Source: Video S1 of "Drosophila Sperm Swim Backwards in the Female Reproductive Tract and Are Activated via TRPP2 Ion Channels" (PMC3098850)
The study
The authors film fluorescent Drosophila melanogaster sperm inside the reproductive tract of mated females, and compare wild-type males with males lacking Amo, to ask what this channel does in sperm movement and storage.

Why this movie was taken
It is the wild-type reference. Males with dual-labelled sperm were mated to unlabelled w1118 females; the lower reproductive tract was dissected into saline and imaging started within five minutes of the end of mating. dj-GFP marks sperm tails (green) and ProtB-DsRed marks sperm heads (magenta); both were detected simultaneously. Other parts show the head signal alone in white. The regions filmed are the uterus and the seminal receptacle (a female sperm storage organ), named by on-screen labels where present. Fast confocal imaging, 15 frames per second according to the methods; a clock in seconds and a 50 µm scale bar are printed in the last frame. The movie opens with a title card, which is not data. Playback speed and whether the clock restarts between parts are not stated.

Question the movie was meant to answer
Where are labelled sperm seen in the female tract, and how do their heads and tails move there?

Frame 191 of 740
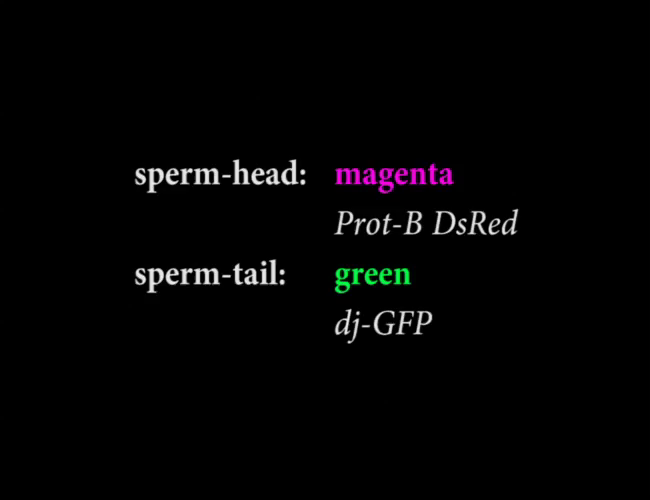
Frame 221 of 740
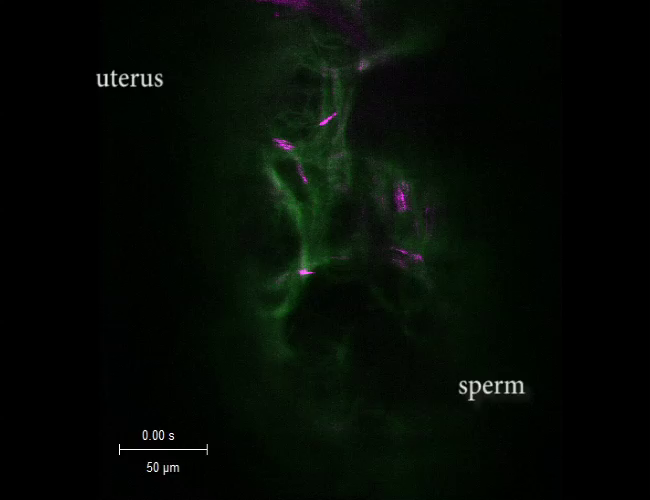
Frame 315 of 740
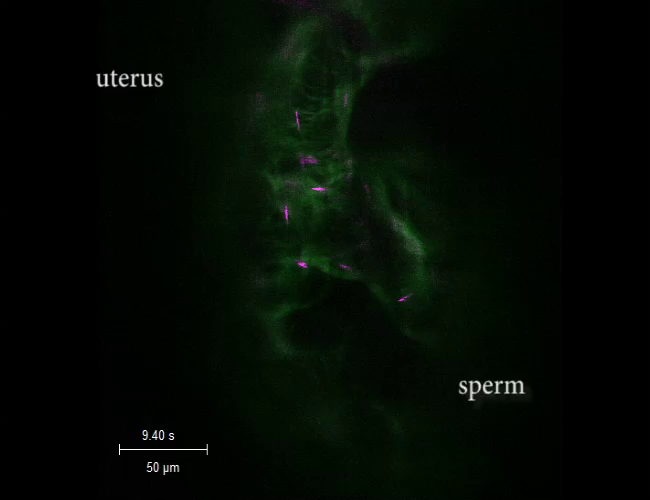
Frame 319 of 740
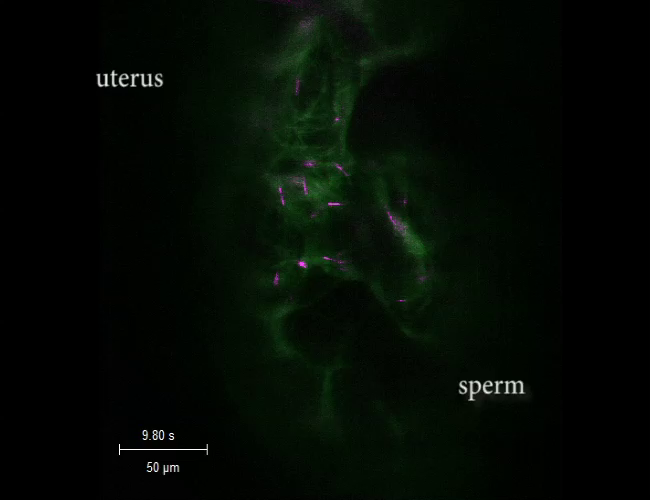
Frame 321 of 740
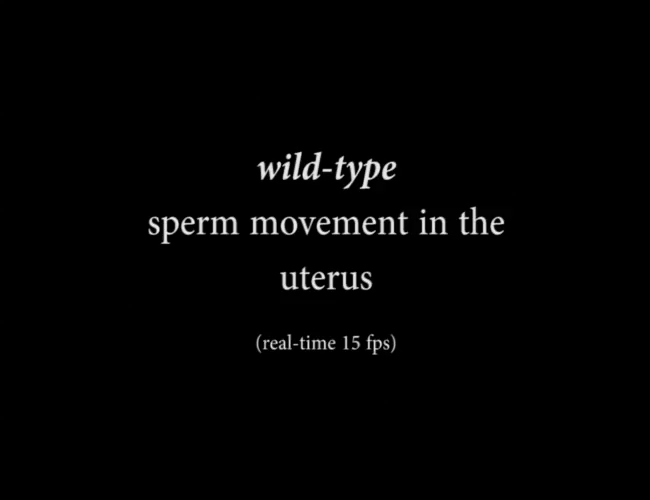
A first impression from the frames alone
One sperm head stays moored for nearly 10 s inside an actively moving tangle. Seen: this head stays within about 5 µm and only tilts, while other heads slide at up to about 60 µm/s and the tail bundles beside it are remodelled. It is still there in the last uterine views (replayed to frame 471). Inference: a pivot with little translation fits a head caught at one end, by snagged tails or by adhesion to the lining or to a seminal clot. A head outlasting the bundles around it makes attachment to something other than those bundles worth testing. Its position at a lasting boundary may mark a holding site, but one head cannot show that.

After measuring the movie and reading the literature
One bright spot stays put among swimming sperm
In one freshly mated fruit fly uterus, one bright spot that looks like a sperm head stays almost in place for ten seconds while other heads swim past, but the film cannot show whether it is a held sperm, a dead sperm or glowing debris.

The cause of this standstill could not be tested: neither the uterine lining nor the plug is labelled, the spot's own tail cannot be traced, and no uterus without labelled sperm was filmed. What follows concerns one spot in one wild-type uterus.

Most sperm heads here come and go within a fraction of a second. One bright spot, at the upper left margin of the large dark space, is present in 50 of 50 decoded colour frames, 0.00-9.80 s, and in 45 of 45 frames of what appears to be a replay. It stays within 2.0 x 5.0 µm, drifting 4.2 µm at a median 1.4 µm/s. It is the single 10 s track among 409; the next lasts 2.0 s, or 3.4 s with a looser rule. A stricter rule breaks it into two pieces near frame 269, where another head crosses, though an oblique body remains visible. Tails beside it are remodelled: green correlation falls from 0.92 to 0.55 and the bundle ending at the spot vanishes. The first reader's observation is right.

It is probably one sperm head: tapered, turning about 27°, shortening from about 6 to 4.5 µm with its left end nearly fixed sideways. Measured the same way as the others, its length falls within their range. Against this, it is unusually bright, no tail is seen, and its colour cannot exclude red autofluorescence. Red bodies occur near the receptacle and overlap it in elongation, though 5 of 5 measured kept their length.

A dead or jammed sperm explains the data as well as attachment. The spot's drift follows the margin right beside it (r = 0.86) but not two adjacent stretches (r = -0.23, -0.33), so a bond to the margin is not supported. Outlasting one bundle does not exclude being held by other tails.

It does not clearly repeat: 0 of 2 usable uterine movies. The amo-/- and second wild-type uteri gave slow tracks of up to about 7 and 4 s at edges and crowded corners, but these are faint, broken or merge heads.

The paper does not mention held heads; Figs 3, 4 and S5 do not isolate one, though S5 counts slow moments. In mouse, heads anchoring and pivoting on the uterine wall, and inactive sperm at the junction, are described; in flies, the autofluorescent plug is tied to keeping the sperm mass. I found no fly report of single heads dwelling in the uterus, but searched only titles and abstracts of open papers. One immobile head is ordinary; a holding site would need many heads, a labelled wall and tail movement in three dimensions.

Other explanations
1) Dead, immotile or passively jammed sperm, no special attachment: about 50%; fits everything measured. 2) Living sperm attached to lining, plug or clot: about 15-20%; fits the fixed end and loss of one neighbouring bundle, but no such surface is labelled and two of three margin stretches do not follow the spot. 3) Autofluorescent tissue or debris: about 20-25%. For: static red-only bodies exist in the receptacle region without sperm (Video S2) and beside it in wild type (Video S6, Fig. 3C); five measured in S6 had elongation 1.3-2.2, overlapping the spot's 1.8-2.6, and position ranges of 0.6-2.5 px. Against: all 5 kept their length (CV 0.04-0.07), whereas the spot turns and shortens by about a quarter. They were not in a uterus, so they are an imperfect control. 4) Successive heads at one place: about 5-8%; needs hand-over near frame 269. 5) Display artefact or repeated frames: under 1%; the scene around it moves and the spot drifts.

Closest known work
Nearest: PMC11584178 (opened at passages): mouse sperm anchor and pivot by the hooked head on uterine and utero-tubal epithelium, and dead or inactive sperm accumulate at the junction. Same: live heads held in a female tract. Differs: mammal, hook, epithelium contact seen, many cases. What would be left as new is only a fly uterine example, with cause unknown. PMC3098850 (source, opened): same data, pooled slow speeds only. PMC10834028 (opened at passages): fly mating plug is autofluorescent and linked to keeping the sperm mass in the bursa; bulk, not single heads. PMC10847118 (opened at passages): fly seminal receptacle ultrastructure; different organ, no live dwell times. PMC5765343 (opened at passages): fly sperm motion before and after transfer; no held heads in those passages. PMC8808094 (mating plug; search listing only, not opened).

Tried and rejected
First track centred about 20 px too low followed other signal; redone. Colour as a test of DsRed: cannot separate it from red autofluorescence. Comparing half-maximum length of the spot with thresholded length of other heads: different measures, withdrawn; same-measure values given. Margin motion as proof of attachment: 1 of 3 stretches agrees. Elongation alone against autofluorescence: ranges overlap. S2 and S6 slow tracks as repeats: identities not continuous. 'Up to 60 µm/s' for other heads was not re-measured; it lies within Fig. S5.

